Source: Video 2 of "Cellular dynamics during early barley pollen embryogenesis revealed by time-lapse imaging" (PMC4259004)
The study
The authors isolate immature barley pollen (cv. Igri), most of it at the late uni-nucleate microspore stage, and follow individual grains in culture for up to 15 days to sort their responses to the culture conditions.

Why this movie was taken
It is an example of one of the response types. Before imaging, anthers were kept in 0.4 M mannitol (1 day at 25°C, 1 day at 4°C), then the isolated pollen spent 1 day in SMB medium; imaging began on transfer to KBP medium. Left panel: GFP fused to the SV40 nuclear localization signal, driven by the maize UBIQUITIN1 promoter, marking nuclei (green). Right panel: the same field in DIC (grey), acquired synchronously. Confocal stacks of 9 planes were taken every 3 min; the interval between movie frames is not stated. No clock or scale bar is printed; microspores are about 30 µm across.

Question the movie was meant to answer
What do the nucleus and the interior of an immature pollen grain do over time in culture, and does the grain change in size or content?

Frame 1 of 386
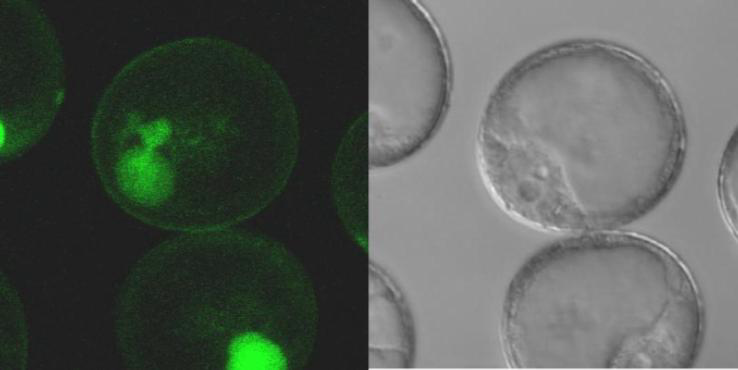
The central grain is a living, strongly vacuolated immature pollen cell. One large vacuole fills most of it, pressing the cytoplasm into a thin layer under the wall and a granular pocket on one side. The GFP-NLS reporter is imported through nuclear pores, so its concentration in that pocket points to an intact nuclear envelope; the rounded body inside the pocket in DIC is probably the nucleolus. Smaller GFP lobes adjoin the main nuclear mass. They could be extensions of a lobed nucleus, a second nucleus, or reporter in nearby cytoplasm, and one frame cannot decide. The faint rim may be thin cytoplasm or wall autofluorescence. The grain below keeps a brighter nucleus at its own edge, so reporter level varies between cells.

In the anther, such a microspore normally divides asymmetrically into a vegetative and a generative cell, then loses its vacuole and stores starch. Starvation in mannitol and cold can divert barley microspores toward embryogenesis, in which the nucleus often moves inward and divisions continue within the wall. Other grains follow a pollen-like path or die. The movie will test which course this grain takes. For now it is round and turgid, with an off-centre nucleus and no visible dividing wall.

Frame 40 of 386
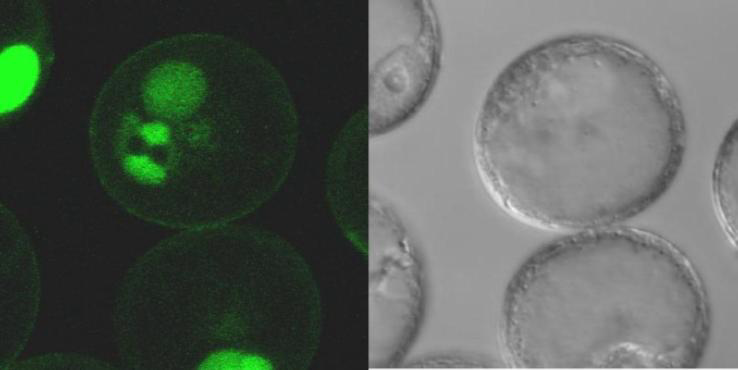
The large nucleus is travelling along the grain's periphery inside its cytoplasmic pocket. It starts on one side of the smaller GFP bodies, passes across them and ends well clear on the other side, while those bodies hold their place. They are therefore not lobes of this nucleus, as my first note allowed. The grain is probably already bicellular, with a mobile vegetative nucleus and a generative nucleus anchored near the wall, though no dividing wall is visible.

In DIC, the nucleolus and granular cytoplasm move with the nucleus until they leave the focal plane, which suggests cytoskeleton-driven transport through the thin cytoplasm around the vacuole. The smaller, brighter body is pinched between two GFP-free spheres, perhaps small vacuoles or storage bodies, and by now its two lobes look separate. Both nuclei retained their reporter throughout, so nothing here indicates mitosis; a thin bridge may remain unresolved. The vacuole persists, the grain keeps its size, and neighbouring nuclei also shift.

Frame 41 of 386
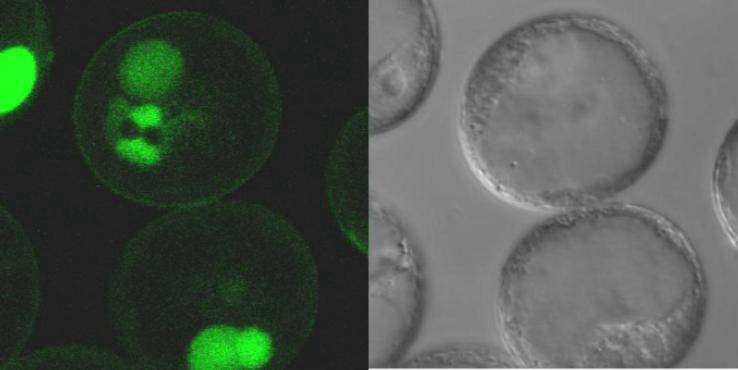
The central grain keeps the same internal organisation over this single step. It and the grain below are displaced together, still touching, while the other neighbours stay put, so the grains were probably pushed or drifted passively in the medium. Relative to its own wall, the large nucleus shifts only slightly against the two brighter bodies; a small roll of the grain or continued slow nuclear migration would both explain that. Grain size and the large vacuole are unchanged, and the retained nuclear GFP-NLS gives no sign of mitosis.

Faint reporter surrounds the GFP-free spheres and extends as a wispy arm toward the vacuole, probably a cytoplasmic strand holding small vacuoles or storage bodies. Only a dim bridge lies between the brighter bodies, so whether they are one pinched nucleus or two stays open.

The displacement brings more of the lower grain into view, showing a larger, dimmer GFP body beside a smaller, brighter one in its granular cytoplasm. This resembles a vegetative and generative pair, so that grain too is probably bicellular.

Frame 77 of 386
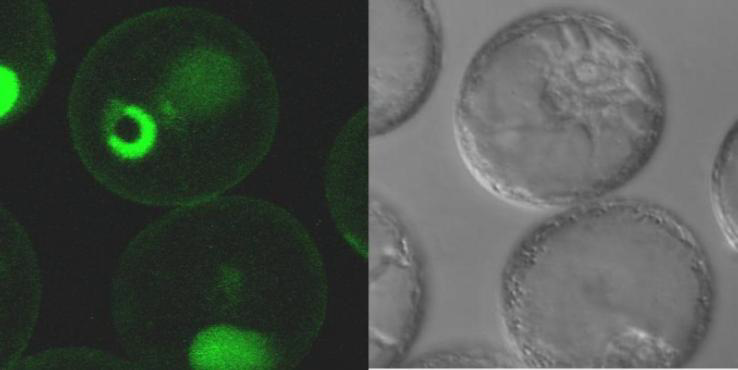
The presumed vegetative nucleus moves inward from its place beside the wall and probably begins mitosis. It first stays beside the smaller nucleus, then leaves quickly late in the interval. In DIC, granular cytoplasm travels with it, and strands radiate from around it through the vacuole, probably carrying the actin and microtubules that move it. In the last step its GFP-NLS drops by about a third and spreads beyond its former outline, as expected when the envelope opens and NLS cargo escapes. A rounded body still visible there in DIC may be the nucleolus, so the breakdown may only be starting; a change of depth could contribute, but the nucleus held its brightness and outline until this step.

The smaller, brighter body now shows itself to be one nucleus, probably the generative one. Its two lobes join abruptly into a crescent that then wraps most of the way around a single GFP-free sphere. This corrects my suggestion that the lobes had separated: the two spheres had pinched the nucleus. Those spheres probably fused, since the remaining one looks larger. A small vacuole or storage body denting the nucleus fits best; a nucleolus excluding GFP is less likely, given the gap in the ring.

The lower grain's two bodies repeatedly shift and overlap. Both grains keep their vacuoles and nearly the same size.

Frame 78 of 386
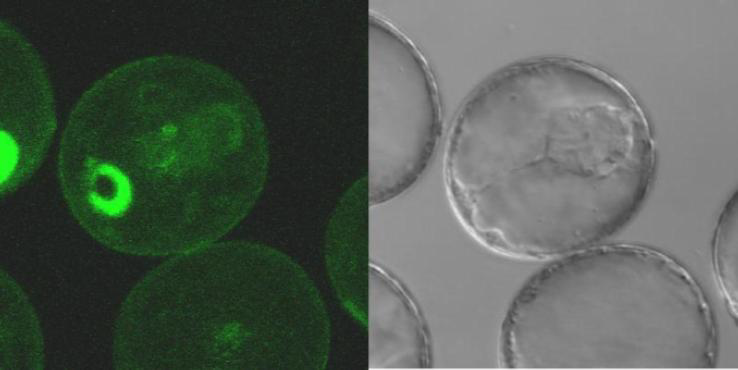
The presumed vegetative nucleus has probably opened its envelope for mitosis. Its reporter, already spreading just before this step, is now only a broad haze with faint arcs and a small brighter spot. In plants the nuclear envelope fragments as spindle microtubules penetrate it [PMC6527396], which would release NLS cargo like this; no spindle is labelled here. In DIC, a compact granular island of cytoplasm fills the same region, with a thin strand running from it through the vacuole.

The crescent-shaped, presumed generative nucleus keeps its strong GFP-NLS, its GFP-free sphere and almost the same orientation. It therefore held its import and its place near the wall, so the two nuclei behave differently within one grain, and the grain did not roll much.

All grains shift in the same direction, the DIC detail changes in several at once, and the faint fluorescence rises in every grain. The stage and imaging settings were probably reset, perhaps with a pause, so the abrupt differences are not a measure of biological speed and the brighter haze is not by itself released reporter. Dispersal began before the reset, however, so the reset does not explain it. The grain is still vacuolated and looks only a few percent wider.

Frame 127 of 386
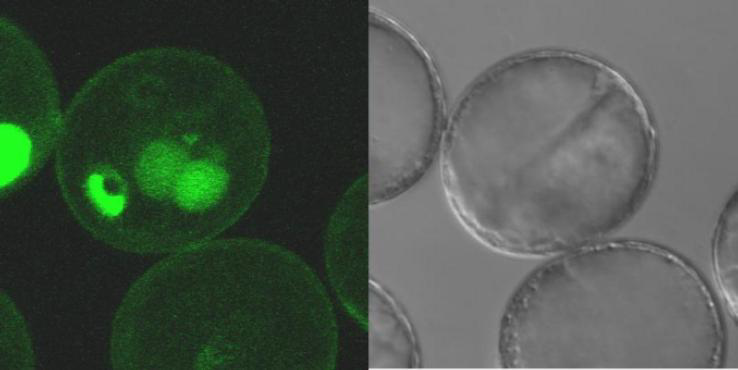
The vegetative nucleus has probably divided. Where there had been only cytoplasmic haze, two similar, dim round nuclei appear and then brighten, as expected if new envelopes formed and NLS import resumed. The spindle was not seen, so this remains an inference. Several small GFP bodies appear with them, possibly micronuclei from lagging chromosomes; fewer are visible later.

The presumed generative nucleus kept its reporter throughout, so it did not join this division. Its ring opens into a shorter crescent against the GFP-free sphere.

The daughters do not stay separated. One passes beside the crescent, then both travel along the periphery with granular cytoplasm, overlap as one mass, and resolve again as two, so fusion is unlikely.

After the daughters have formed, granular cytoplasm in DIC draws out across the vacuole and a straight band is left running from the wall to beyond mid-grain. The band then holds its position and angle while cytoplasm and nuclei move past it. This fits a young, incomplete partition laid down after division better than a mobile strand, although a fixed cytoplasmic sheet could look the same. Both daughters end largely on one side of it. The grain widens only slightly.

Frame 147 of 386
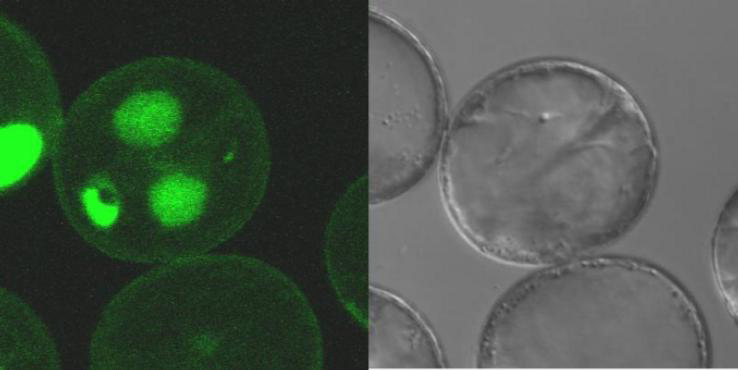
The two daughter nuclei, probably vegetative in origin, now move apart and settle as separate bodies, confirming that their earlier overlap was not fusion. One crosses from mid-grain toward the wall while its sister, slightly smaller and brighter, shifts much less; separation is quick at first and then slows. Each keeps a rounded outline and strong GFP-NLS, consistent with intact, importing interphase nuclei. Microtubules radiating from the nuclei may space them within shared cytoplasm, as in other multinucleate plant cells, but no cytoskeleton is labelled here.

The presumed generative nucleus stays near the wall and shortens into a compact cap on its GFP-free sphere, with a faint reporter rim around the rest. At least one small GFP body persists, still a possible micronucleus.

In DIC, the straight band keeps its place and angle and now lies between the daughters. The moving nucleus passed across its line near the inner end, so the band cannot yet seal the grain. Fine branched strands come into view beside the relocated nucleus; they are probably cytoplasm crossing the vacuole and distinct from the band. Incomplete walls bridged by cytoplasm occur in embryogenic rapeseed microspores [PMC4658426], and a partial wall would fit here too. The grain remains vacuolated, without clear enlargement.

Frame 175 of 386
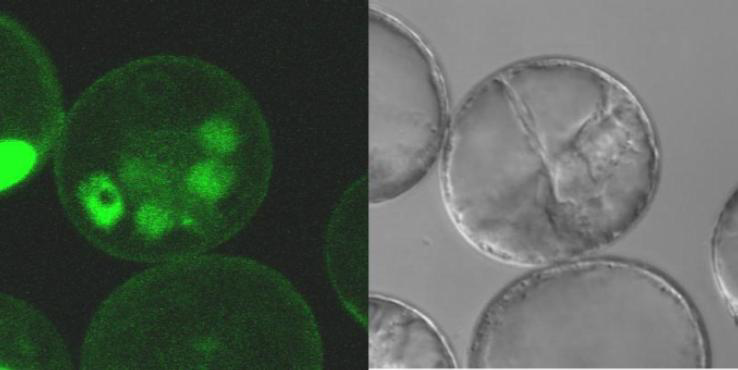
Both daughter nuclei probably go through another mitosis, one slightly before the other, so the vegetative lineage is proliferating. They stay round while one slides round toward the generative nucleus; then that nucleus loses its GFP-NLS abruptly while its sister remains bright. As two small, dim bodies appear in its place, the sister's reporter spreads into a broad glow, as expected when its envelope breaks down and NLS cargo escapes. By the end there are four small nuclei of unequal brightness, probably reforming and resuming import. This repeat strengthens the earlier inference of mitosis, though no spindle is labelled.

The generative crescent also changes, in a single step: its bright cap is lost as its reporter spreads through the whole body around the dark sphere, without leaking beyond a sharp outline. Its envelope may have opened inside a membrane-bound generative cell, making the sphere probably that cell's vacuole; nuclear reshaping remains possible but would have to be sudden.

In DIC, cytoplasm gathers into a thick strand, and a thin straight sheet then forms inward from the wall, meeting the older band near mid-grain. It appears as the daughters reform, so it is probably a cell plate, though a strand is not excluded and no complete partition shows. Grain size barely changes.

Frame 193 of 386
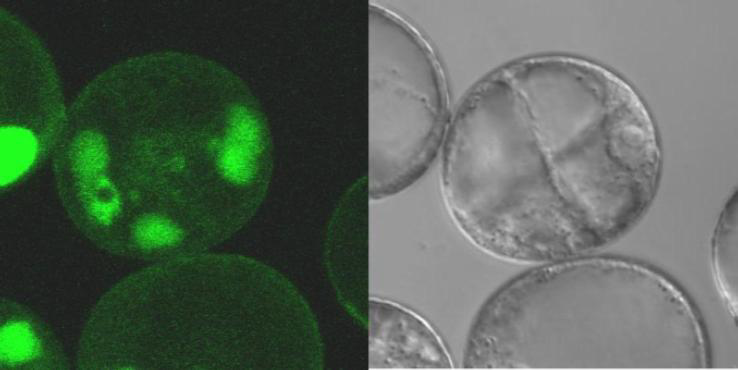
The four probable daughters of the vegetative nucleus rebuild and spread out, so this lineage's second division has given four lasting nuclei. The dim fourth body drops into the cytoplasmic haze, reappears behind the generative ring and emerges along the wall as a clear round nucleus. All four brighten as NLS import recovers. Two gather against the wall on one side; the others move apart along the opposite periphery, flanking the generative ring. Movement is quick at first, then slow. Cytoskeletal transport probably carries them.

The generative cell keeps its GFP-free sphere and yields no separate daughters. Its reporter does not gather back into a cap but stays patchily spread around the sphere, which fits an envelope that opened without a completed division better than simple reshaping; two nuclei too close to resolve cannot be excluded. A small, possible micronucleus drifts, then fades from view.

In DIC, the straight sheet now spans almost the whole grain and crosses the older band, which has not moved and looks like its side branch. Two nuclei lie on each side of the sheet, probably one from each of the two mitoses, so the sheet lies where a wall between sister nuclei would form. That makes a developing wall more plausible, though vacuole-crossing cytoplasm could look similar. The grain still divides internally without enlarging.

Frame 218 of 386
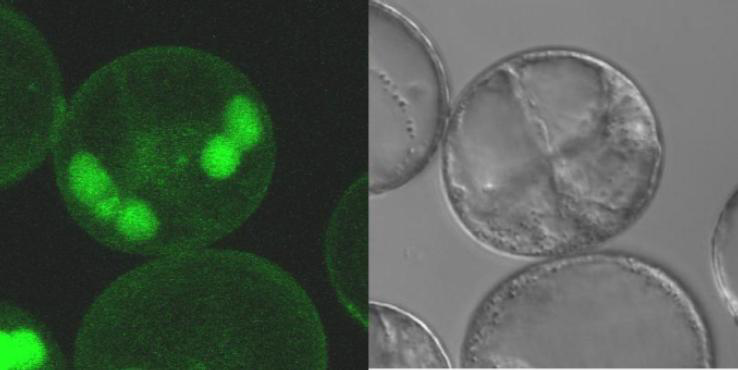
The four vegetative-lineage nuclei stay in interphase and reposition as two pairs on opposite sides of the dividing sheet. All four keep rounded outlines and strong, somewhat brighter GFP-NLS, as expected if import continues after the last mitosis. On one side, the separate nucleus slides along the wall toward the presumed generative ring, mostly early on, while its partner shifts the same way, leaving the ring wedged between them. Its dark sphere fades as the neighbour overlaps it, so overlap is a simpler explanation than loss of the sphere. In the other pair, one nucleus swings inward, making two distinct bodies.

No nucleus is seen crossing the sheet, which holds its place in DIC as the nuclei move. It forms a steady cross with the older straight band, and this supports two developing partitions over mobile strands. The grain does not enlarge appreciably.

The left neighbour's bright nucleus slides steadily out past the edge of the view mid-interval. That grain's cytoplasm does not brighten, so this is migration rather than mitosis.

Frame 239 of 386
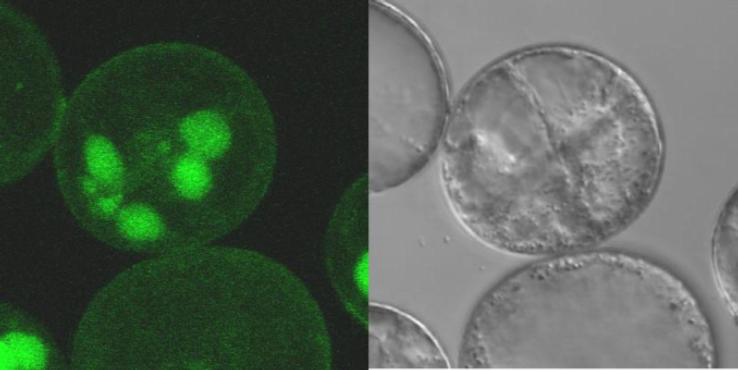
The four vegetative-lineage nuclei stay in interphase while the grain rearranges its contents around them. All keep strong GFP-NLS and smooth outlines, so their envelopes are intact and no further mitosis shows. In the wall-side pair, the inner nucleus leads toward the grain's middle and the two briefly separate. The outer one then rounds up and follows until they touch again, now well away from the outer wall. Cytoskeletal positioning is likely. The leading nucleus ends against or over the dividing sheet in projection, but does not clearly pass it, so the sheet may be acting as a barrier.

In the other pair, one nucleus elongates and draws away from the generative nucleus, whose GFP-free sphere and faint rim reappear. The sphere was therefore hidden by overlap, not lost.

In DIC, granular cytoplasm spreads through formerly clear vacuolar space as the sheet persists, probably reflecting vacuole subdivision, although focus may contribute. The grain barely enlarges.

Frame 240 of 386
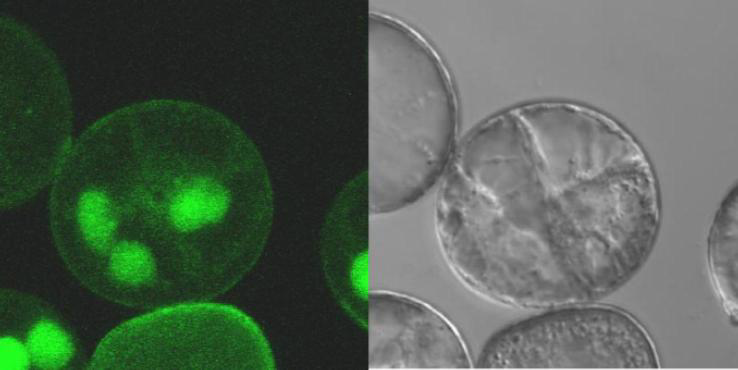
The central grain keeps its four vegetative-lineage nuclei in interphase, and their strong GFP-NLS shows that nuclear import continues. The inner pair now overlaps as one two-lobed mass, which earlier separations suggest is contact or projection rather than fusion. The presumed generative ring and its sphere are no longer resolved, perhaps hidden behind the adjacent elongated nucleus or out of plane; its loss cannot be inferred.

In DIC, the dividing sheet and its side branch look sharper and meet near the grain's middle, with another short band projecting inward from the opposite wall. This favours several developing partitions, though thick cytoplasmic strands remain possible. The grain keeps its size.

The swollen grain below has burst. Its clear vacuole is replaced by granular contents, its outline is narrower and its rim brighter, and the grains around it have jumped in position. A companion movie of the same field shows this grain whole: it stays binucleate while it swells, then loses about a quarter of its width in one step and spills its contents through the far side. Uptake of water beyond what its wall could bear is the likely cause, as proposed for rapeseed microspores that burst in hypotonic medium [PMC6382338].

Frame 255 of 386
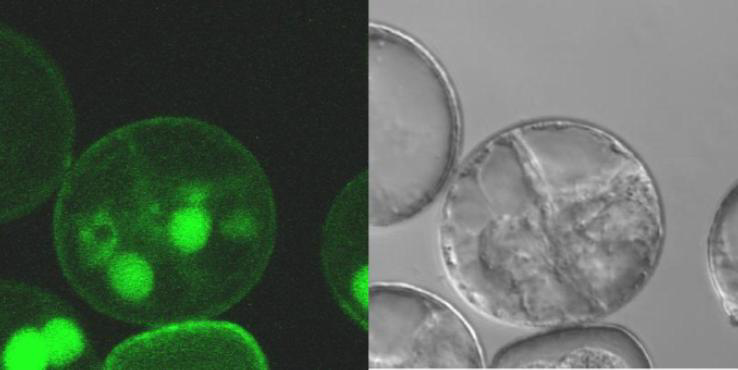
Two of the four vegetative-lineage nuclei, one in each pair, probably enter another mitosis while their partners stay in interphase. In the inner pair, one partner dims and then abruptly loses its GFP-NLS, as expected when the envelope breaks down; a small body lingers beside the surviving nucleus, and late on a dim round body appears on its far side. These could be reforming daughters, though the small one may be a micronucleus. In the other pair, the elongated nucleus spreads into a broad glow at nearly the same time and then fades; no daughters show yet, so migration out of plane remains possible there. The two lie on opposite sides of the sheet, so its separation does not set this timing. Both probably descend from the same earlier mitosis, and sister nuclei sharing a cycle would explain it.

The generative ring and its dark sphere reappear as that nucleus fades, so it had been hidden, not lost.

In DIC, the sheet and its branch persist, with a faint GFP line along the sheet, probably cytoplasm lining a developing wall. The grain does not enlarge.

In the burst grain below, granular contents draw away from the wall into a rounded clump and no nucleus shows, as expected of a dead, retracting protoplast.

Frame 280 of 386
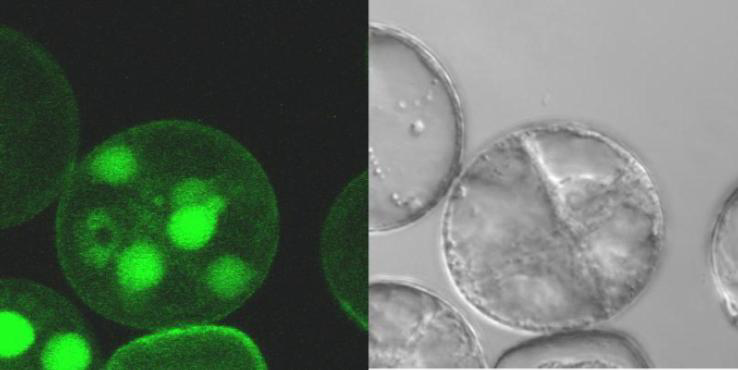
The mitosis in the inner pair has most likely finished, leaving two reforming daughters. The round body near the far wall brightens and slides along the periphery, while a broad, dim nucleus fills in behind the surviving partner, next to the small lobe noted before. That lobe may still be a micronucleus.

On the generative side of the sheet, a new dim nucleus appears and then moves quickly to the outer wall, with granular cytoplasm gathering there in DIC, before it slows and keeps brightening. A faint body also shows beneath the undivided partner. These are probably the daughters of the elongated nucleus, so mitosis now fits its fading better than migration alone, although the fainter body is uncertain. The vegetative lineage would then number about six nuclei.

The generative ring keeps its dark sphere and does not divide. The sheet and side branch persist around a clear vacuolar space, supporting internal partitioning, while the grain barely enlarges.

In the left-hand lower neighbour, two touching nuclei separate, and the right neighbour's nucleus vanishes abruptly, by mitosis or by leaving the plane.

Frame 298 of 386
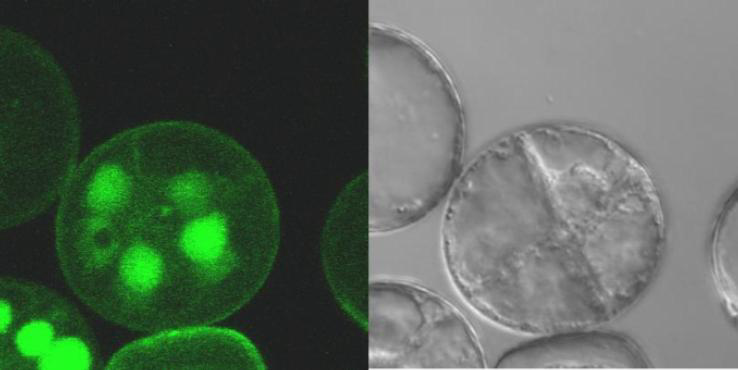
The central grain is now positioning the nuclei from its last divisions rather than starting another round. In the inner group, the dim nucleus near the far wall moves inward early and slips behind the bright undivided nucleus. That bright nucleus later draws away from the other dim one, clearly separating a body that had looked like its lobe. The two dim nuclei stay distinct, supporting their identity as daughters. The small lobe becomes hard to resolve, probably through overlap. Across the sheet, the upper nucleus moves late toward the generative ring, which does not divide; the suspected extra daughter remains uncertain.

In DIC, the sheet persists while strands and granules invade the clear space beside its branch, consistent with vacuole subdivision, though focus varies. The grain does not enlarge.

The left-hand lower neighbour gives the clearest mitosis so far. One nucleus abruptly releases its GFP-NLS into a broad glow while its sister stays bright, then two bodies appear and brighten rapidly, as expected when daughter nuclei resume import.

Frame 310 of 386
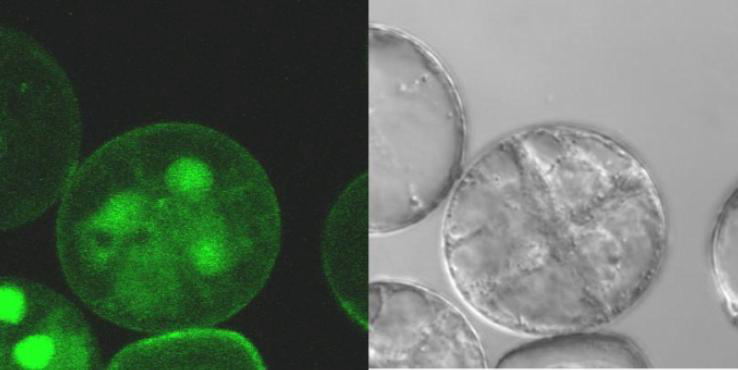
The two vegetative-lineage nuclei that sat out the last round now probably enter mitosis, one on each side of the sheet. The nucleus below the generative ring keeps a compact, bright outline, then abruptly spreads its GFP-NLS into a broad glow that fades. The brightest nucleus across the sheet does the same only a few frames later. This fits envelope breakdown releasing NLS cargo. Again the nuclei that divide nearly together lie on opposite sides of the sheet and are probably sisters from an earlier mitosis, while their same-side neighbours stay out of step, so timing seems to follow lineage rather than compartment. No definite daughters show yet.

The loss of the bright nucleus uncovers the dim one behind it, which stays round, while the upper one on that side brightens, so both earlier daughters seem to remain in interphase. The generative ring keeps its dark sphere without dividing, and a second GFP-free spot appears beside it, perhaps a small vacuole.

In DIC, the side branch becomes a clearer band reaching the outer wall, and granular strands cross the other half, favouring further partitioning. The grain does not enlarge.

In the left-hand lower neighbour, one of the touching nuclei also disperses into a glow, suggesting another mitosis.

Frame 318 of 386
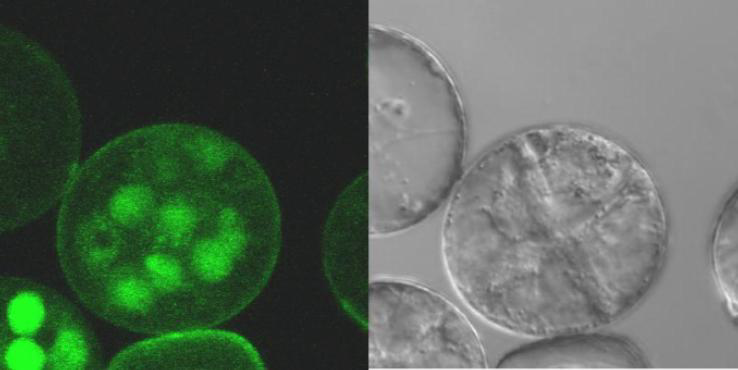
The vegetative lineage is finishing one mitosis while others run alongside it. The glow below the generative ring condenses quickly into two dim nuclei, which separate, round up and brighten as NLS import resumes, confirming that division. Across the sheet, the upper nucleus abruptly loses its GFP-NLS soon afterwards, and late in the interval one or two faint bodies appear near its former place. It was therefore probably entering mitosis too, which corrects my view that it would stay in interphase.

More slowly, a body emerges beside the persistent nucleus on that side and another near the sheet. These may be daughters of the bright nucleus that dispersed earlier, though projection hides their parentage. About seven or eight vegetative-lineage nuclei are now likely. The generative ring keeps its dark sphere without dividing.

In DIC, the sheet and its branch persist; an extra band on the generative side sharpens and then fades, so it may be a strand or a focus effect. Division still proceeds without enlargement. In the lower-left neighbour, one new nucleus brightens from the earlier glow, supporting mitosis there.

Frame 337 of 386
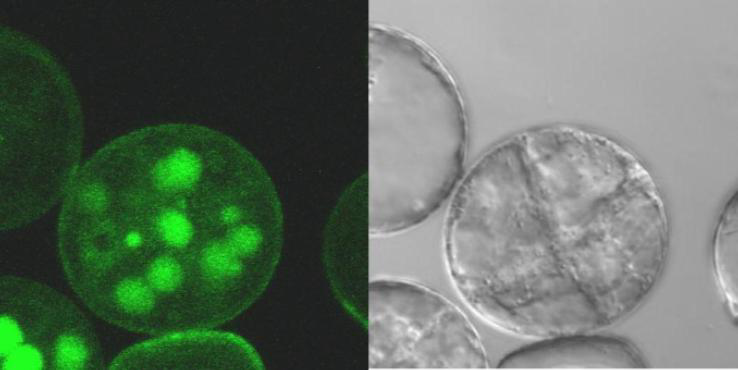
The vegetative lineage adds another probable mitosis, now in the nucleus above the generative ring. That nucleus quickly spreads its GFP-NLS into a broad glow and disappears, as expected at envelope breakdown. Dim bodies later appear to either side of its old place, one near the sheet and one against the outer wall, and both brighten. They are probably its daughters resuming import, although the inner one comes to overlap an upper nucleus that could instead be its sister.

That upper nucleus brightens early from a faint body, supporting completion of the earlier division across the sheet, then drifts toward the sheet. A dim nucleus in the outer group also rounds up. About eight or nine vegetative-lineage nuclei are now likely, plus a few small bodies. One compact, bright body ends beside the generative ring, probably a micronucleus.

The generative ring fades and reappears without dividing. In DIC, the sheet and side branch persist as narrower lines, favouring walls over mobile strands, and the grain still barely enlarges.

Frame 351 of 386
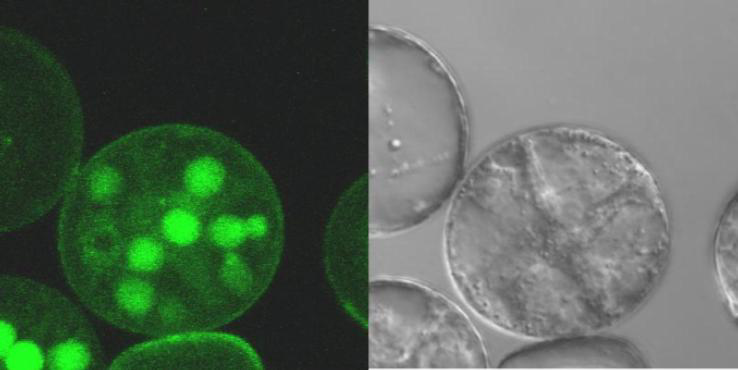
The vegetative lineage probably goes through another mitosis, this time in the outer group across the sheet. Of two adjoining nuclei there, one rapidly loses its GFP-NLS while the other stays bright, as expected if only one envelope breaks down. Late in the interval a dim body appears below the survivor and another near the wall of the grain. They are probably its daughters starting import, although nuclei rising into view could look similar. Two small bodies beside the survivor keep their reporter and sharpen, so they have import-competent envelopes and may be micronuclei.

Above the generative ring, the nucleus near the outer wall brightens, supporting the last division. The fainter nucleus behind the upper one fades into haze, by dispersal or loss of focus. The compact body beside the ring vanishes early, perhaps by envelope rupture or movement out of view.

The ring still does not divide. In DIC the sheet and branch persist, favouring continued partitioning without clear enlargement.

